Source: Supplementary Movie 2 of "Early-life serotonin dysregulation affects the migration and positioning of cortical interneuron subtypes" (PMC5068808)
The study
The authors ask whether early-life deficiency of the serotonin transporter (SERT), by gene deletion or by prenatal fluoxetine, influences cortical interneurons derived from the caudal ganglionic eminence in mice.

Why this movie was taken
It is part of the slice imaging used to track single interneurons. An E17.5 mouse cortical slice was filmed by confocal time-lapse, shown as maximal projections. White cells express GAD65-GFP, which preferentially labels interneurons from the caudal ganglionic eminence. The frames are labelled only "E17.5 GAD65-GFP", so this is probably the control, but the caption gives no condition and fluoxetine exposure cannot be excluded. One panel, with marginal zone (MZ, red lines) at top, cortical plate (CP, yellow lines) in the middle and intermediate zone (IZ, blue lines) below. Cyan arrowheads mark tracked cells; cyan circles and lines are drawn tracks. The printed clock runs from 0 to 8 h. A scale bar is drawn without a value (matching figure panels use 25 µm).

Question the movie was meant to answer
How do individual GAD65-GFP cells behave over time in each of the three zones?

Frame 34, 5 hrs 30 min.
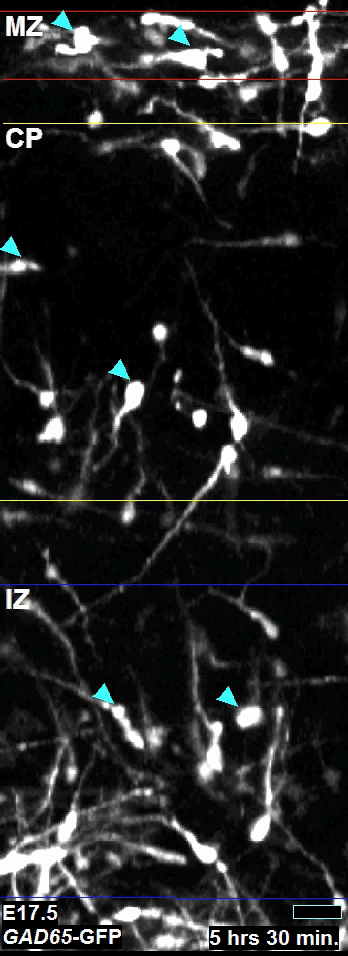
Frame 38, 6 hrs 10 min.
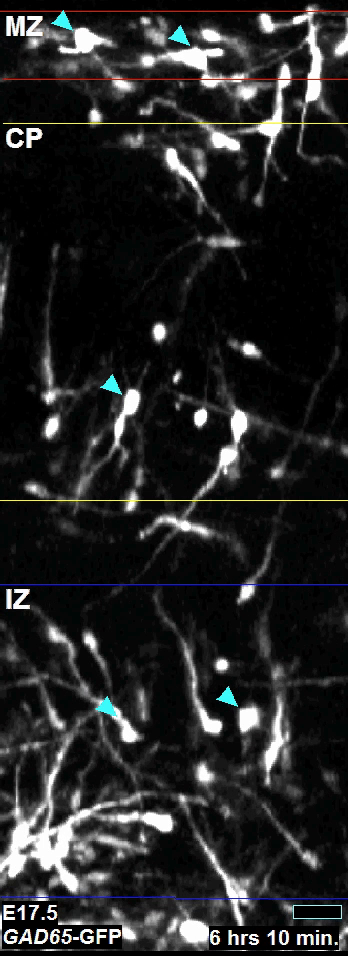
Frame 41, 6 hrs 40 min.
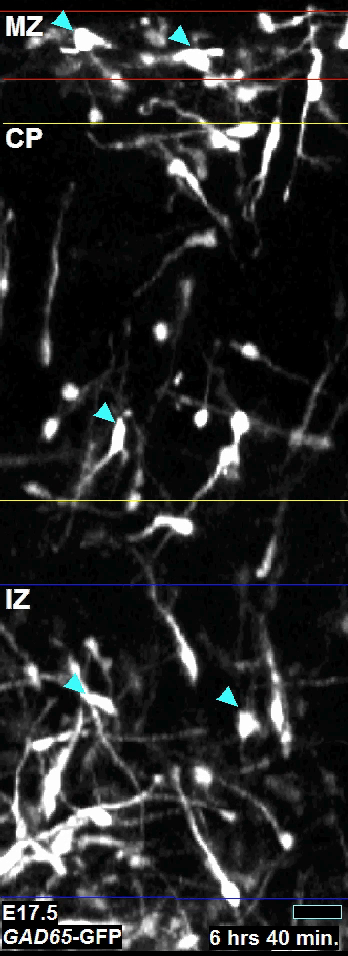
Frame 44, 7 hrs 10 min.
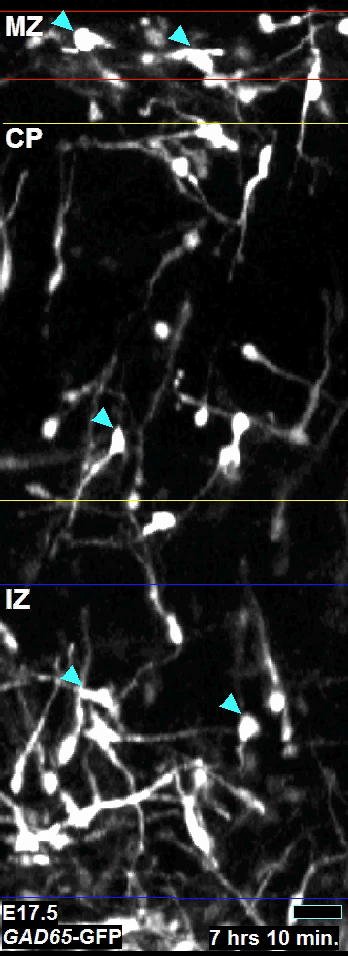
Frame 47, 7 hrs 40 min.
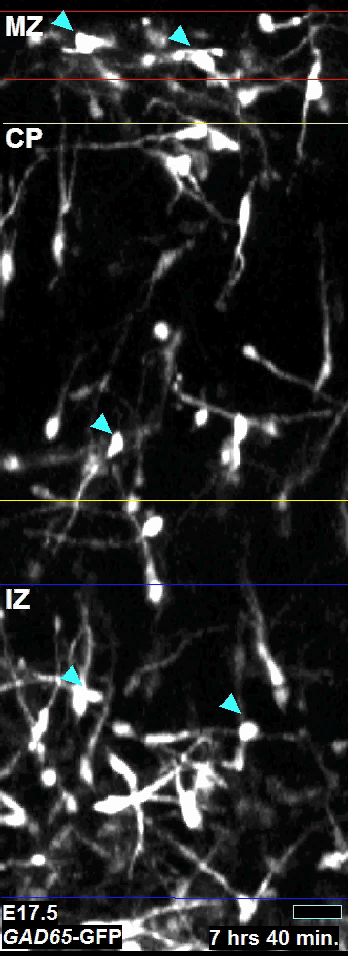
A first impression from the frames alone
A plate neuron enters the marginal zone, then grows a deep-directed process and returns to the plate. Seen: the soma crosses the lower marginal zone border around 4:30-4:40 and stays for over an hour. A deep-directed process then lengthens, the soma is back in the plate by about 6:40, and it keeps descending to the end behind a long thin front. Known: interneurons at this age exchange between the marginal zone and plate, and loss of CXCL12/CXCR4 retention lets cells leave the marginal zone. Inference: one cell makes both crossings within about two hours, so entry may be a reversible test of the zone rather than settlement.

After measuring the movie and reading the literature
Young interneuron visits cortical surface layer, then leaves
In a control mouse brain slice, one migrating inhibitory neuron appears to climb into the outermost cortical layer, stay about an hour and a half, put out a new process from its rear and head back down, a turn-around of a kind already described for these cells.

The decisive test, following the cell through the unprojected stack, cannot be run, so everything here rests on one cell in projection. Within that limit the first reader's description holds. One of two neighbouring neurons heading for the surface climbs from deep in the plate, passes the lower marginal-zone (MZ) line between 4:30 and 4:40 and stays in the deeper half of the zone until about 6:10. Meanwhile a thin process grows from its rear into the plate. Then the soma drops by 20 um or so in one 10 min step, is in the plate by 6:40 and travels about 95 um by the end. Its neighbour also carried a deep process but stayed at the border, so the behaviour is not general even here.

Is it one cell? In favour, the process was joined to the MZ soma before a second cell slid across its path, the two somata separate again by frames 41-42, and no soma-sized object remains in the MZ after frame 38. Against, a small bright feature already in the MZ disappears over the same frames, so the brightness lost there exceeds what the entrant brought, and counts just below the border are lower on exit than on entry. I put one-cell identity at about 80%.

The source paper does not discuss returns; it counts zone switches. Figure 1c shows that this movie is the control. Mapped onto the movie, Figure 1e has one line from near this cell's start to its MZ resting place and another from the MZ to its final position. The authors therefore seem to have plotted both legs, either as a split track or as two cells. The mapping is approximate. The plotted end point of the ascender is empty at 8 h, which favours a split track but does not prove it.

The interpretation is only partly supported. Entry was reversible for this cell, if it is one cell. 'A test of the zone' is a purpose one event cannot show, and chemokine retention was not measured. No clear repeat was seen in two other movies viewed coarsely, and Movie 1 is the same slice.

Turning back and turning inward at the MZ were reported by Yokota and colleagues, 11% and 8% of MZ cells after radial-glial contact, with one filmed cell that reached the top and later turned back. Polarity reversals occur in control interneurons. What is left is a clear single example of radial entry and exit within about two hours, and a modest caution about scoring zones by start and end.

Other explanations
1. Swap with a resident MZ cell (about 14%). For: a small bright feature at about (278,50) is there from the start and is gone by fr38-39; Fig 1e has one track ending in the MZ at about (274,65) and another starting there at about (276,43). Against: in fr36 that feature is separate from and above the soma and fades in place; it is much smaller than a soma; no soma remains at the ascender's plotted end point at 8 h.
2. Swap with the horizontal cell crossing at y about 125 (about 5%). The two overlap in fr36-40. Against: they separate in fr41-42, the horizontal one moves smoothly left along its own process, and the deep process joined the MZ soma beforehand.
3. Drift or boundary error (about 1% for the path). Neighbouring MZ cells stay put. Zone lines are hand-drawn, so dwell time could change.
4. On meaning: culture stress or random direction change rather than zone sampling. Not excluded; many descending radial cells appear late in the movie.

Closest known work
Nearest: PMC1950908 (passages opened; Yokota 2007). E16 slices; 11.2% of MZ interneurons turn back and 8.0% turn radially into the plate after radial-glial endfoot contact; 12.8% reach the top of the plate then move tangentially; Movie S18's legend describes one that reached the top, ran along the MZ and turned back. Same: reversal and inward turning at the MZ. What is left: a radial entry and radial exit by one cell within about 2 h with the rear process appearing first, n=1.
PMC4263148 (opened; Murthy 2014): same line and age; scores cells entering cortex 'and not going back into the IZ or further migrating in the MZ', so returns were anticipated, though CP-MZ-CP trips are not described in the passages read.
PMC11412908 (opened): polarity reversals in migrating MGE interneurons, controls included.
PMC10538647 (opened): review; CXCR4/7 loss causes early exit from streams.
PMC3236753 (abstract only): multidirectional movement in neonatal MZ.

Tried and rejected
Movies 3 and 4 gave no clear repeat at 30 min sampling. Movie 1 is the same slice, not a replicate. Identity swap was tested with false-colour maps and box counts: not favoured, but not excluded, because a resident bright feature vanishes too and entry and exit counts differ. The peak tracker locked onto the horizontal cell in frames 39-40 (y=129). The idea that a deep process predicts return fails on the right-hand neighbour. Searches found no paper with CP-MZ-CP round trips and dwell times; several classic paywalled imaging papers could not be read, so this is no proof of novelty.

